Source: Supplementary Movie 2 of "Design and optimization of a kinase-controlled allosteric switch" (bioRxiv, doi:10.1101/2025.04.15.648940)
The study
The authors build protein switches meant to respond to phosphorylation by a chosen kinase, insert them into target proteins, and test them in cultured cells. Here an ERK switch (version 3) is inserted into a nanobody against F-actin.

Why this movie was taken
It is one of a set of four comparing phosphorylatable (PRTP) and non-phosphorylatable (PRAP) switches, with or without MEK inhibition (MEK is the kinase that activates ERK). This one is PRTP with inhibitor. HEK293T cells were serum-starved overnight, then given 10 µM U0126 for at least 30 min. Left panel: the nanobody fused to TagRFP. Right panel: the same field, ErkKTR-iRFP, a reporter designed to leave the nucleus when ERK is active. Spinning-disk confocal, 60x oil objective, one image every 30 s; clock printed in minutes, 0 to 22. Serum is added about 2.5 min after the start; later frames are labelled "+ serum". A scale bar is drawn, but its length is not stated for the movie.

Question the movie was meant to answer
With MEK inhibited, does the distribution of the nanobody or of ErkKTR within the cells change after serum is added, and if so when and where?

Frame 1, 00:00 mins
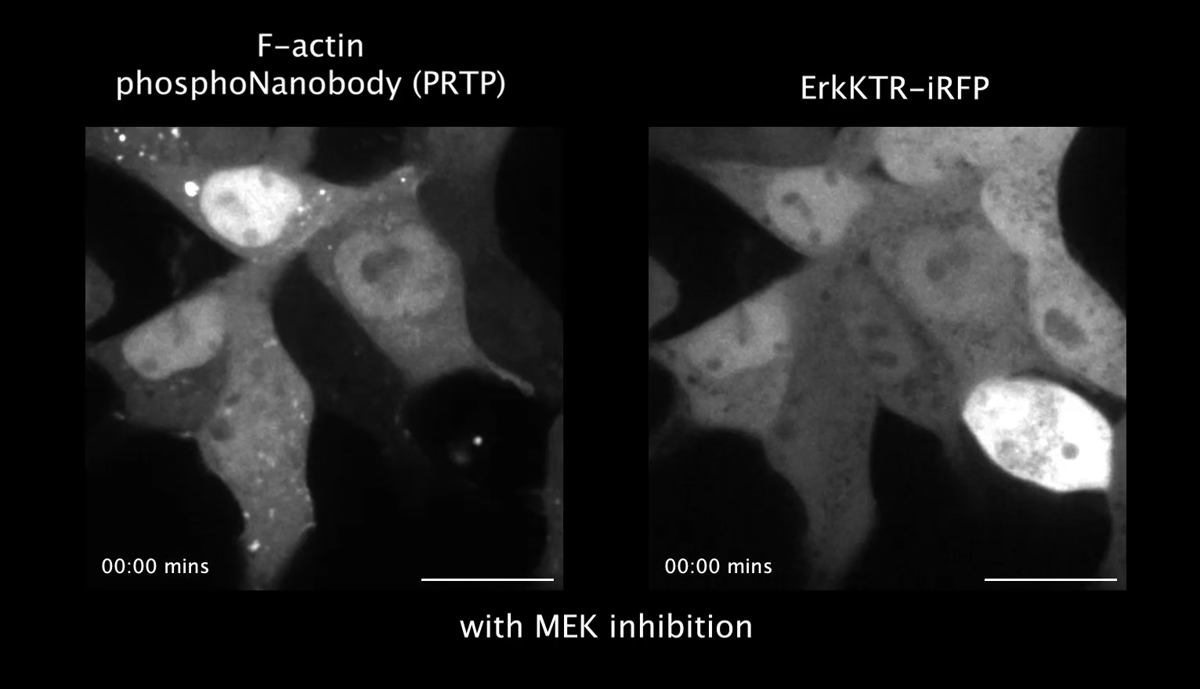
These HEK293T cells carry two readouts of one pathway. Normally, serum growth factors activate Ras, Raf and MEK, and MEK switches on ERK. ERK then phosphorylates ErkKTR, weakening its nuclear import and favouring export, so the reporter leaves the nucleus. The nanobody carries a phosphorylatable ERK switch meant to make its F-actin binding depend on the same kinase. Here U0126 blocks MEK, so the experiment asks whether serum can still move either protein when the step directly above ERK is shut.

Before serum, the starved cells look to have low ERK activity: ErkKTR is brighter in the nucleus than in the cytoplasm in several cells, with nucleoli standing out as dark gaps, though the contrast is modest in some. The nanobody also fills nuclei and spreads diffusely through the cytoplasm, with little signal on filaments or along the cortex apart from a few edges and a thin protrusion. Most of it therefore appears not to be bound to actin, and it is probably small enough to enter nuclei and be retained there. The bright cytoplasmic spots may be aggregates or lysosomal TagRFP rather than actin. Expression varies widely between cells, so each cell must be judged against its own starting distribution.

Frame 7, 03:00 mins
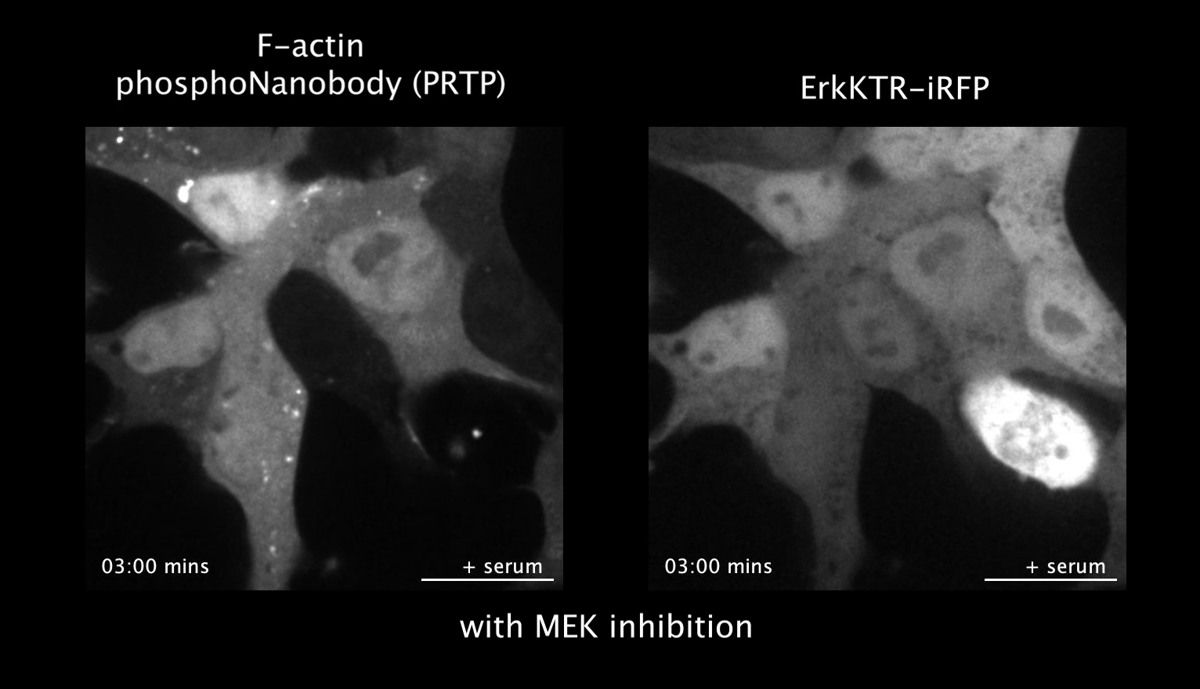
Serum appears to reach the cells' contractile machinery within about 30 s, while ErkKTR gives no sign that ERK has switched on. Between 02:30 and 03:00 the brightest ErkKTR cell draws in by about a quarter of its area, after holding nearly steady beforehand, and the dark gap beside it widens. Serum lipids such as LPA can drive Rho-ROCK-myosin contraction without MEK, so this is a plausible cause. A focus shift or disturbance from the addition could explain part of it, since nuclear profiles change too. The long nanobody-expressing cell is weaker evidence: its lower part was already narrowing before serum.

ErkKTR stays nuclear, and some nuclei stand out more clearly, the opposite of export. That fits the MEK block, but 30 s is too early to judge it.

The nanobody remains mostly diffuse and nuclear. Thin bright lines along the seam between the upper-left and central cells, and beside the brightest ErkKTR cell, were already visible by 01:30-02:30. They may be cortical actin or folded edges, but neither serum nor ERK started them.

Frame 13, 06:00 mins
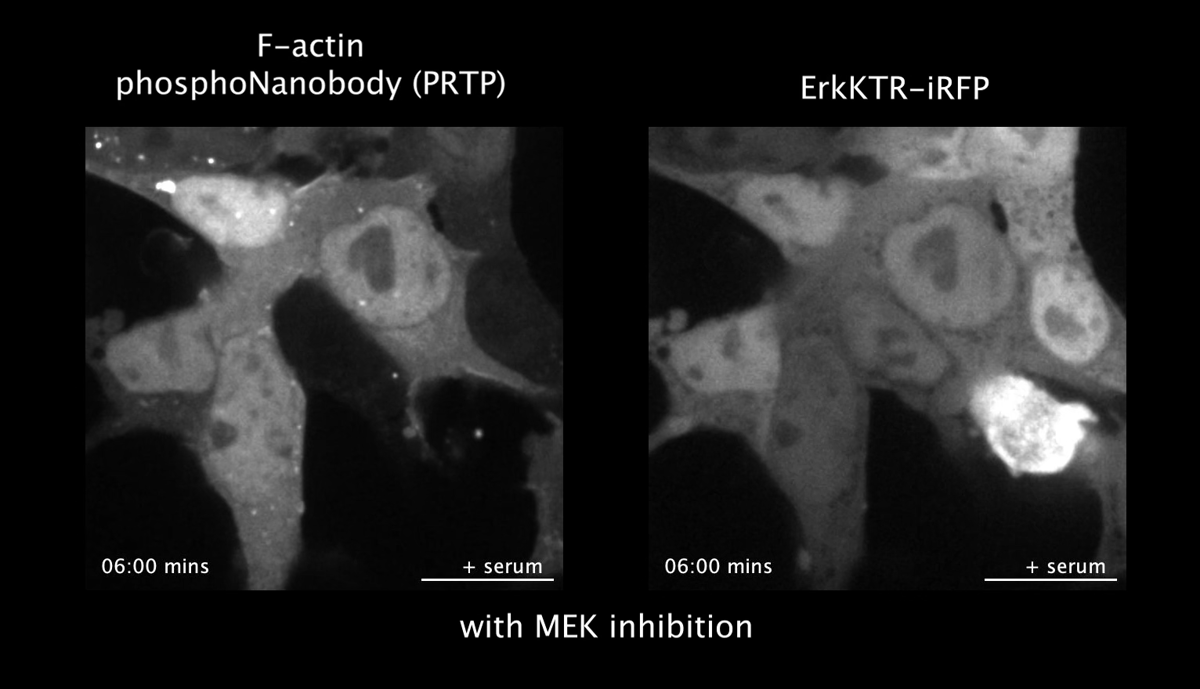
Contraction has just passed its peak, while ERK signalling still shows no sign of starting. The brightest ErkKTR cell shrinks from a smooth oval to a compact body with a ragged, knobbly edge, reaching its smallest area at about 05:00, roughly 40% below its size just before serum. Small rounded protrusions beside the left cell from 03:30 look like blebs, which form when myosin tension pushes cytoplasm against a weakly attached membrane. A gap opens between the central cell and its right-hand neighbour from 03:30, so real shape change explains more than a focus shift alone, probably through serum-driven Rho-ROCK, though this is not tested here.

About 3.5 min after serum, ErkKTR remains nuclear. That is already informative: in the companion movie without inhibitor, nuclei dim by about 05:00 and several are darker than their cytoplasm by 06:00. Several nuclei here are instead larger and crisper in section, and the long cell's nucleus comes into view. The nanobody shows the same changes, so they probably reflect nuclei shifting relative to the focal plane, not new import. Nanobody lines mark a few edges without a general move onto actin.

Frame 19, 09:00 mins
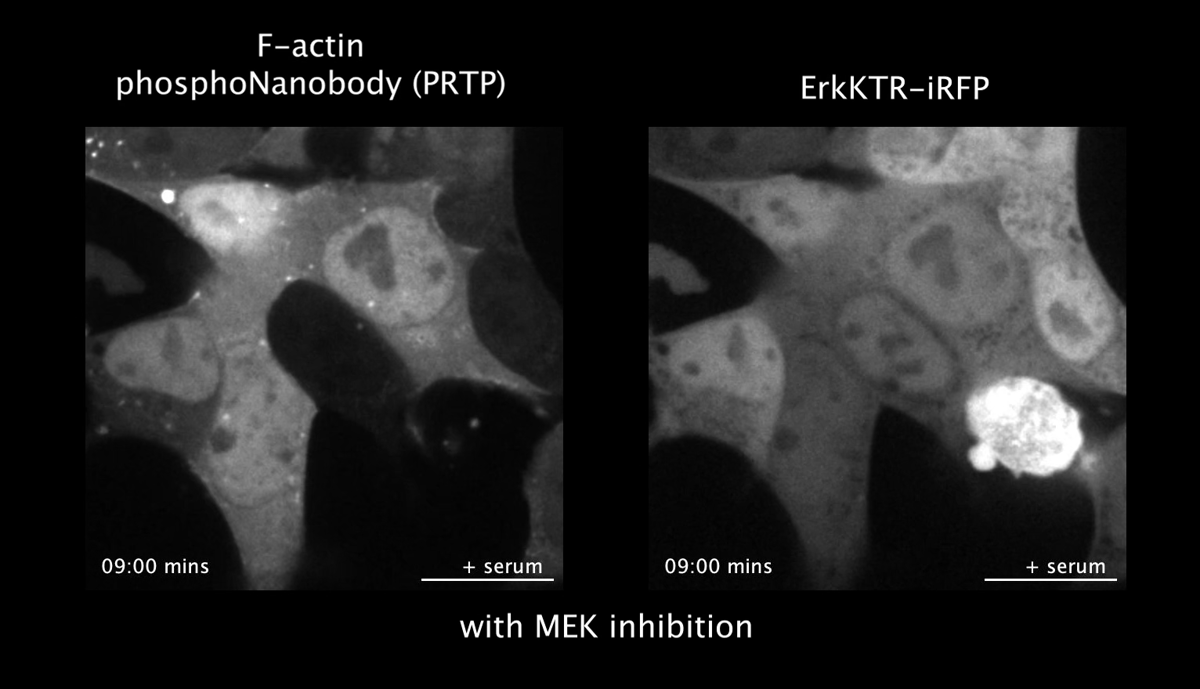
Blebs still come and go about 6.5 min after serum, but the strongest contraction is over. A smooth, rounded bulge swells from the cell at the top within 30 s (by 07:00), then shrinks and merges back by about 08:30. Fast inflation followed by retraction over 1-2 min is typical of a bleb whose membrane regains an actin-myosin cortex (PMC4632591). The brightest ErkKTR cell loses its spiky side projection and rounds up, regaining about a sixth of its 06:00 area even as it pushes out a new bleb by 08:30. The gap beside the central cell closes as its neighbour meets it again. A jagged process also enters the dark space above the left cell by 08:30, where a similar one lay before serum.

ErkKTR is not clearly leaving nuclei, but its nuclear contrast softens in the central, upper-left and right-hand cells, though the right-hand nucleus is still the brighter part of its cell. This could be slight export from residual MEK activity, or a change in focal section reversing the sharpening after serum. The nanobody remains diffuse and nuclear, and some edge lines fade, giving no sign of actin recruitment.

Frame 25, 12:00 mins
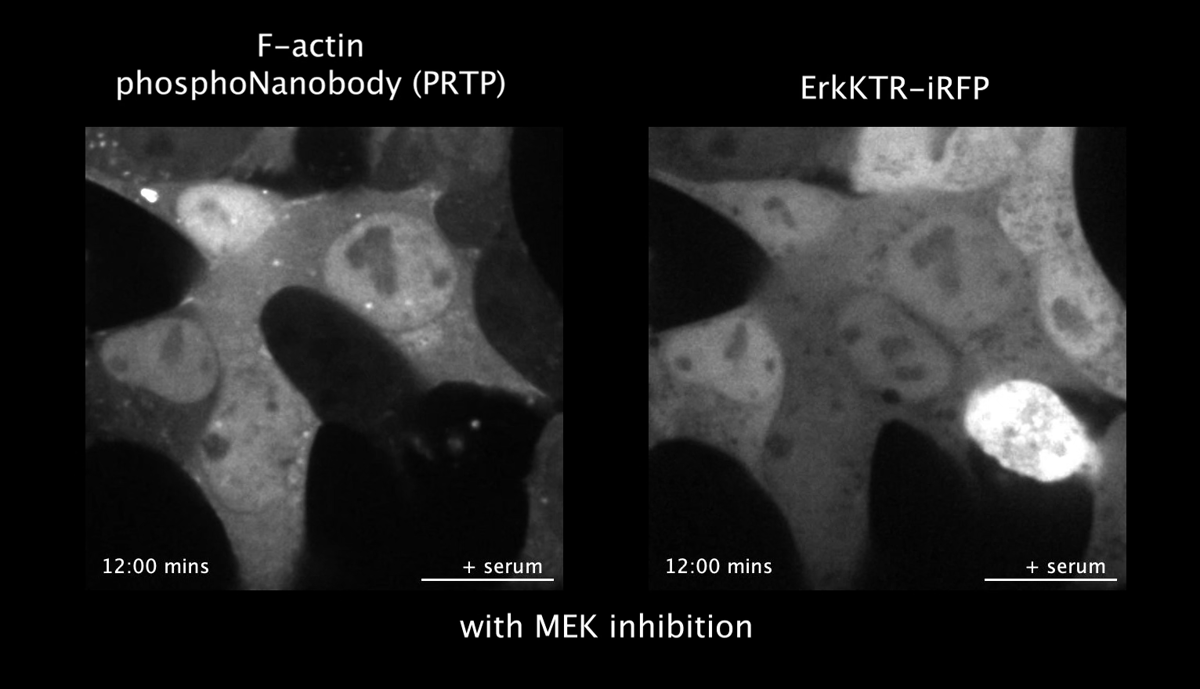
The cells are regaining smoother outlines as blebs resolve, while ErkKTR now hints at a slow, partial shift out of some nuclei. The brightest ErkKTR cell takes its bleb back by about 10:30, then becomes a smooth, elongated oval. The top cell inflates a new bleb within 30 s (by 10:30), which shrinks and merges with the body by 12:00. Cortical tension therefore persists locally but seems to be easing, probably as actin and myosin rebuild under the bare membrane.

The right-hand cell's nucleus, which stood out at 09:00, gradually approaches its cytoplasm in brightness, and the upper-central nucleus becomes nearly level with its surroundings. In that cell the nanobody still outlines the nucleus sharply, so defocus alone is a weaker explanation. Residual ERK activity despite U0126 is possible, though cell reshaping also remains possible, and the left cell stays nuclear. The nanobody remains diffuse and nuclear; a few thin edge lines come and go without sustained actin recruitment.

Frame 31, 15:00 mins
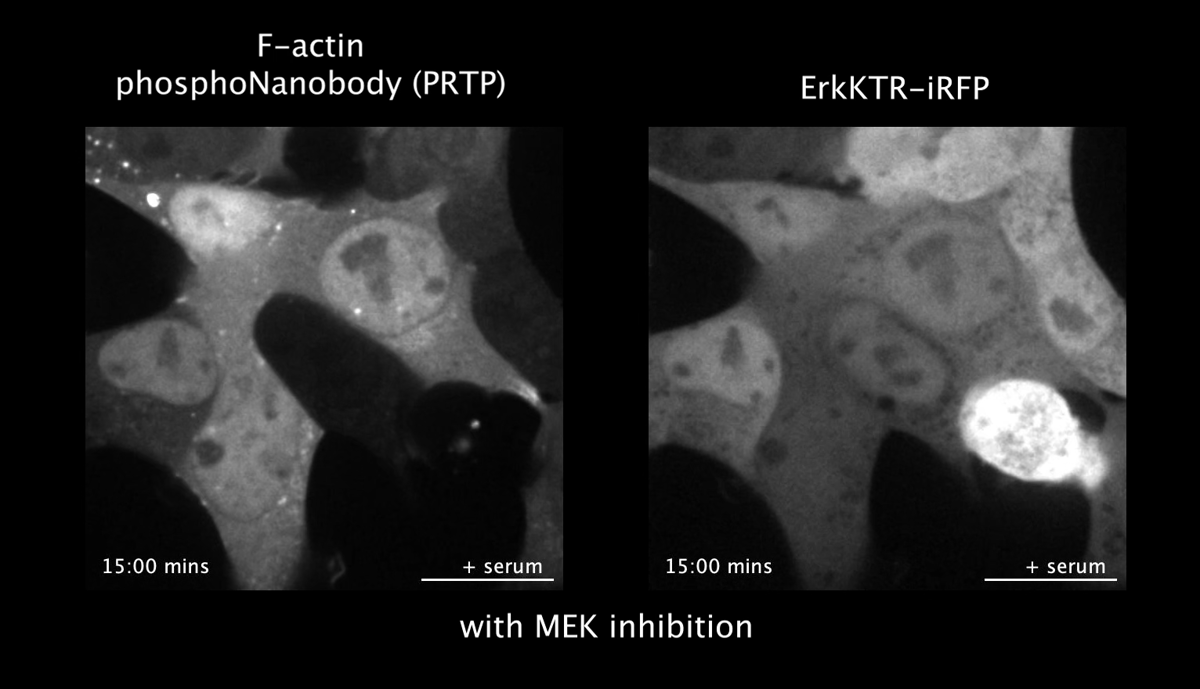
Local blebbing continues while the cells spread back out. The top cell pushes out a small rounded knob by 12:30, then a blunt finger by 13:30; by 15:00 that side is ragged, and its lower border bulges toward the central cell. The brightest ErkKTR cell grows a knobbly side projection from about 13:00, yet its total area increases by about 15% between 12:00 and 15:00, so this is not a second round of contraction. Residual cortical tension, possibly Rho-ROCK-driven, can coexist with respreading, though neither is tested here.

ErkKTR contrast softens a little further in the right-hand and upper-central cells, where nucleus and cytoplasm are now nearly level, while the left cell remains clearly nuclear. No nucleus is emptied 12.5 min after serum, which fits an effective MEK block; small residual activity cannot be excluded. The nanobody still fills nuclei and cytoplasm. From 13:00, and strongly by 15:00, it brightens at the central cell's tapered tip beside the reshaping cell, probably locally bundled actin or a folded edge rather than general recruitment.

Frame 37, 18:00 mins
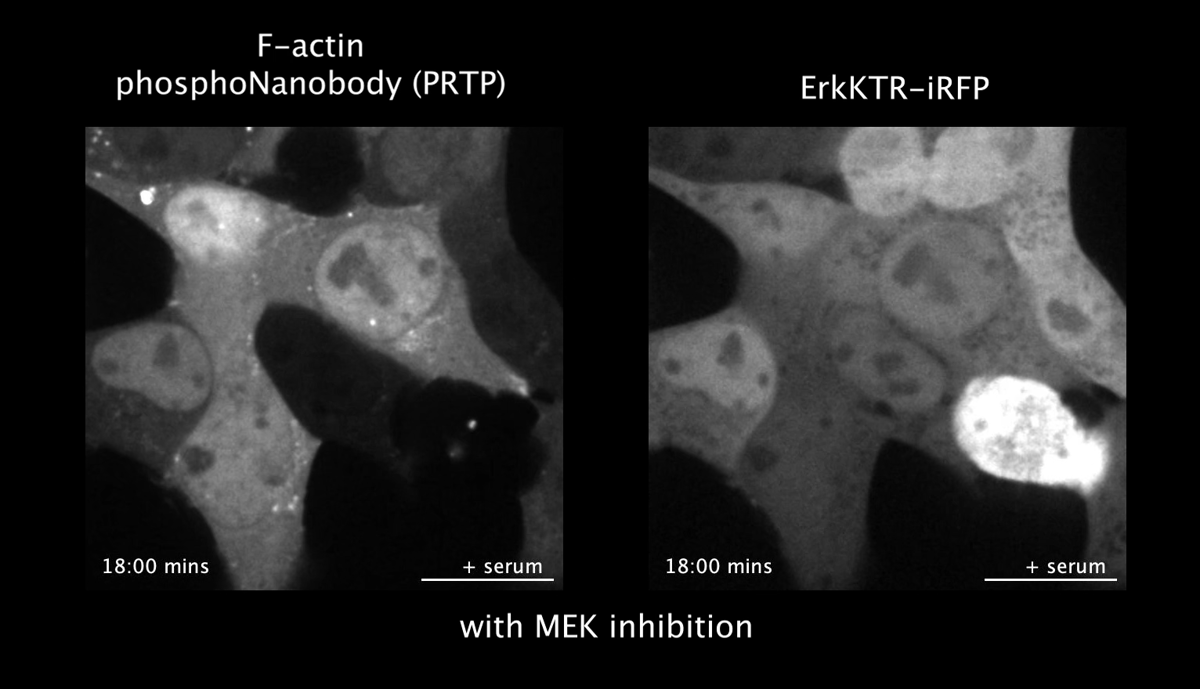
The cells keep regaining area about 15.5 min after serum, and their protrusions are now broader and smoother. The brightest ErkKTR cell has returned to slightly more than its size just before serum; its side projection fills and widens, mostly after 16:30, as the whole body enlarges. Respreading explains this better than contraction squeezing cytoplasm into the projection. At the top, the ragged flank rounds into a large lobe with a clear notch by 17:30-18:00. The lobe carries ErkKTR but almost no nanobody, unlike the body beside it, so it is most likely a separate, rounded neighbour rather than a giant bleb.

ERK reporting stays essentially flat. ErkKTR remains nuclear in the left cell and near-level with cytoplasm in the upper-central cell, with no nucleus becoming clearly darker than its surroundings. This long after serum, that favours an effective MEK block, with shape change needing another pathway, probably Rho-ROCK.

The nanobody stays diffuse and nuclear. The streak at the central cell's tip peaks at 15:30-16:00, then dims and shrinks by 18:00. ErkKTR shows no matching bright spot, so this may be a local, temporary actin accumulation.

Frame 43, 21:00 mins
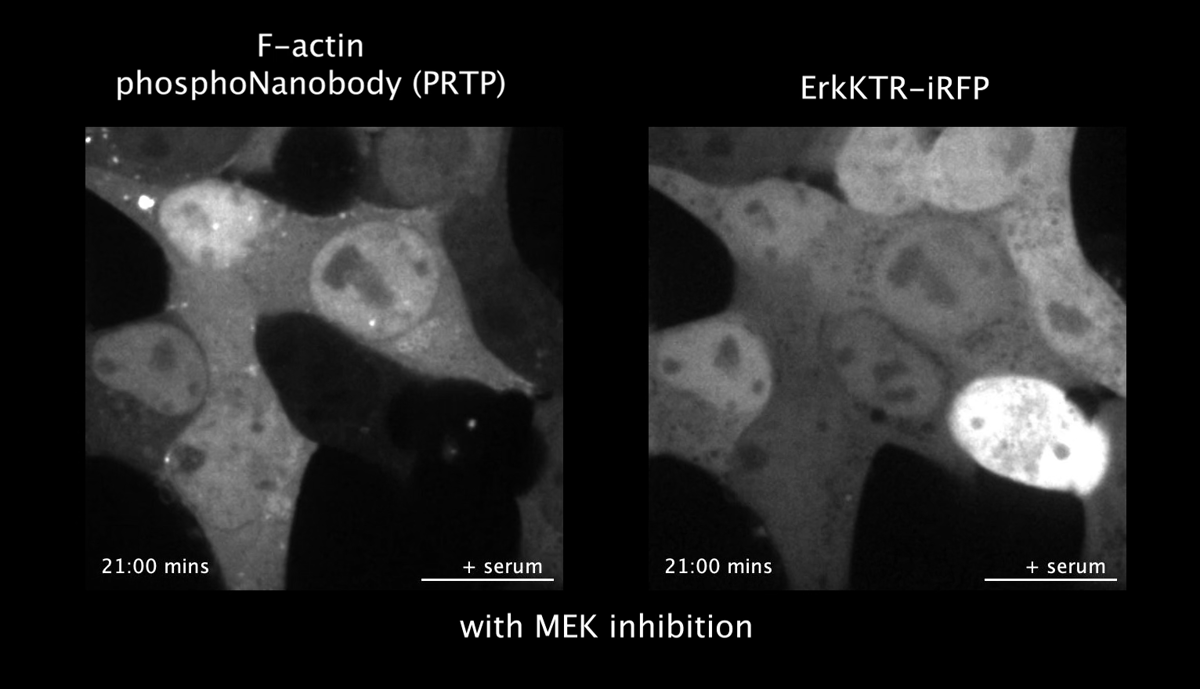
The cells are still spreading, with only local blebbing, and ERK remains off by its reporter about 18.5 min after serum. The nanobody-poor cell at the top pushes a smooth bleb sideways within 30 s (by 18:30), which is withdrawn by 19:30; its rounded body stays in place behind it. The brightest ErkKTR cell's projection merges into a smoother, nearly oval body that is now larger than before serum, and the long cell remains much broader than just after addition. The early contraction was therefore transient.

ErkKTR stays nuclear in the left cell and near-level or slightly nuclear in the upper-central cell; no nucleus empties. In the companion movie without inhibitor, most clearly resolved nuclei were darker than their cytoplasm within about 5 min of serum, so this points to an effective block. The nanobody still fills nuclei and cytoplasm, and the bright spot at the central cell's tip fades to a thin edge. The cells thus contract and recover without lasting nanobody recruitment to actin.

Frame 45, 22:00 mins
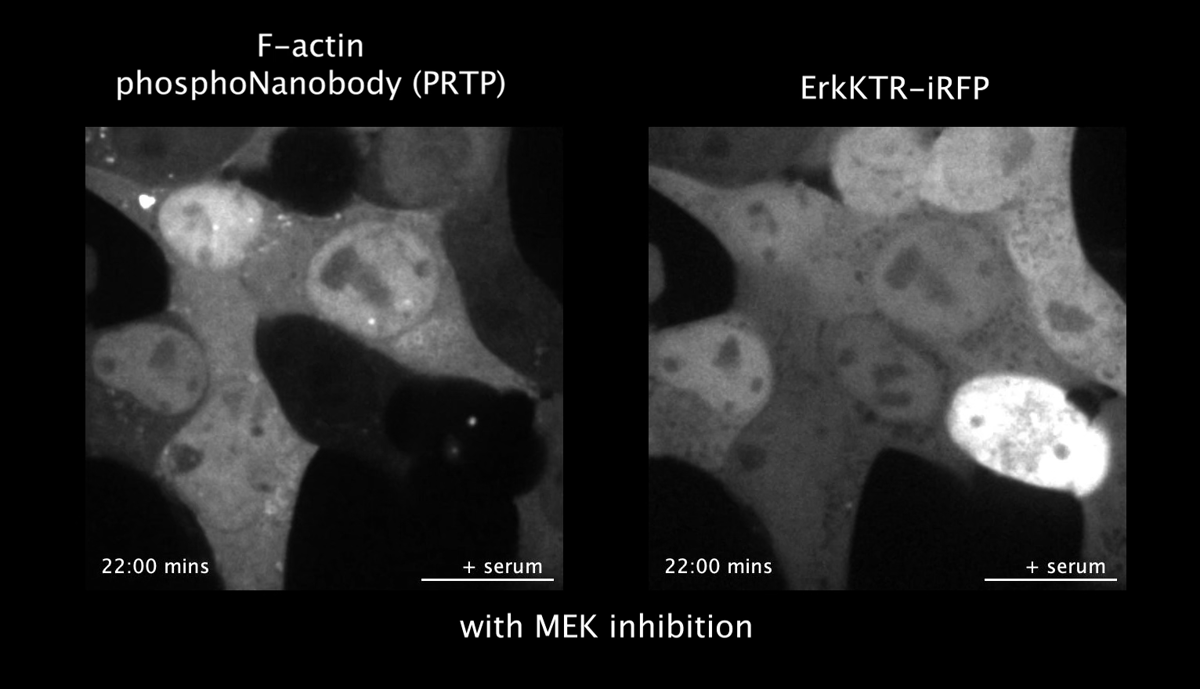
Serum still has not produced a clear ERK response about 19.5 min after addition, though cell edges keep moving. ErkKTR remains clearly nuclear in the left cell and near-level or slightly nuclear in the upper-central cell, with no nucleus emptying. A rounded, weakly fluorescent process enters the dark gap beside the left cells between 21:30 and 22:00. Similar processes lay there before serum and from 08:30 to about 11:00, so it is probably another protrusion from a cell just outside the field. The brightest ErkKTR cell keeps its oval shape, with a notch beside its former projection, and covers about 15% more area than just before serum.

The nanobody-poor neighbour at the top stays round, with no new bleb.

The nanobody ends diffuse and nuclear, without sustained actin recruitment. With MEK inhibited, serum is therefore followed by contraction and recovery, probably through Rho-ROCK, without a lasting shift of either reporter.

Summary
Normally, serum activates ERK through Ras, Raf and MEK; active ERK drives ErkKTR out of nuclei and is meant to control the nanobody's F-actin binding. Here U0126 blocks MEK. At 00:00 ErkKTR was mostly nuclear or near-level with cytoplasm, and the nanobody was diffuse and nuclear, with little edge signal. ErkKTR stayed steady until serum at about 02:30; a few thin nanobody edge lines appeared just before it.

Within 30 s of serum the brightest ErkKTR cell lost about a quarter of its area. By 05:00 it was ragged and about 40% smaller than just before serum. It then regained area steadily, passing its pre-serum size by about 17:30 and ending about 15% larger, while the long cell also broadened. Blebs came and went during this recovery, mainly from a rounded, nanobody-poor cell at the top. Serum lipids acting through Rho-ROCK could drive the contraction without MEK; this was not tested.

Nuclear ErkKTR looked crisper by 05:00-06:00, then softened in several cells by 12:00-15:00, without progressing to emptied nuclei. The nanobody stayed diffuse and nuclear, with only brief edge streaks.

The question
Neither reporter shows a clear, lasting, field-wide redistribution after serum. In the left cell the ErkKTR nuclear-to-cytoplasmic ratio stays near 1.5-1.7 throughout. In the upper-central cell it rises from about 1.1 to 1.3 at 04:00, falls to about 1.0 at 15:00 and returns to 1.1. The right-hand cell rises more strongly to about 05:00, then returns near or slightly below its start by 15:00. The upper-left cell's result depends on which cytoplasm is compared, so weak export there cannot be excluded. The nanobody remains nuclear and cytoplasmic; the streak at the central cell's tip lasts from about 13:00 to 18:00, peaks at 15:30-16:00, and fades.

The companion movies give the scale. With the same PRTP nanobody and no inhibitor, nuclei dim from about 05:00, and ErkKTR ratios in measured cells fall to roughly 0.4-0.9 by 09:30. From about 04:30-07:30 the nanobody gathers at the cortex and on fibre-like lines. Neither happens here, so the movie answers clearly for large changes and only partly for small ones, because nuclei shift in section. The contrast supports dependence on MEK; without inhibitor, the PRAP nanobody shows no comparable gathering although ErkKTR leaves many nuclei, supporting dependence on the phosphorylatable site. These are single fields.

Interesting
1. Cells contract within about 30 s of serum and then respread despite MEK inhibition. The uninhibited companion also contracts and blebs by 03:30-06:00, so this response does not need MEK. LPA-Rho-ROCK-myosin signalling could cause it: in HEK293 cells another receptor, NK1R, drives blebbing through Rho, ROCK and MLCK (PMC3179504). I am confident of the shape change, but only moderately of the cause. Test with vehicle addition, ROCK inhibitor or LPA alone.

2. In the upper-left cell, nuclear ErkKTR falls by about 15% between 00:00 and 22:00. Nuclear nanobody in the same cell falls by a similar fraction, although partly before serum, so a change in section, or bleaching, may explain much of it. Residual ERK activity, or phosphorylation by another kinase such as CDK, remains possible with low confidence. Test with z-stacks, phospho-ERK staining, an ERK inhibitor and a non-phosphorylatable KTR.

3. The nanobody is enriched in several nuclei here but spares nucleoli, even though its intended target is F-actin. In the uninhibited PRTP companion, several nuclei are dimmer than cytoplasm even before serum. Unbound protein may be retained in nuclei when ERK is low, but expression, section or cell-to-cell variation could also explain this. Confidence is low. Test with many cells per condition, TagRFP alone, FRAP, and a version carrying a nuclear-export signal, alongside phalloidin.

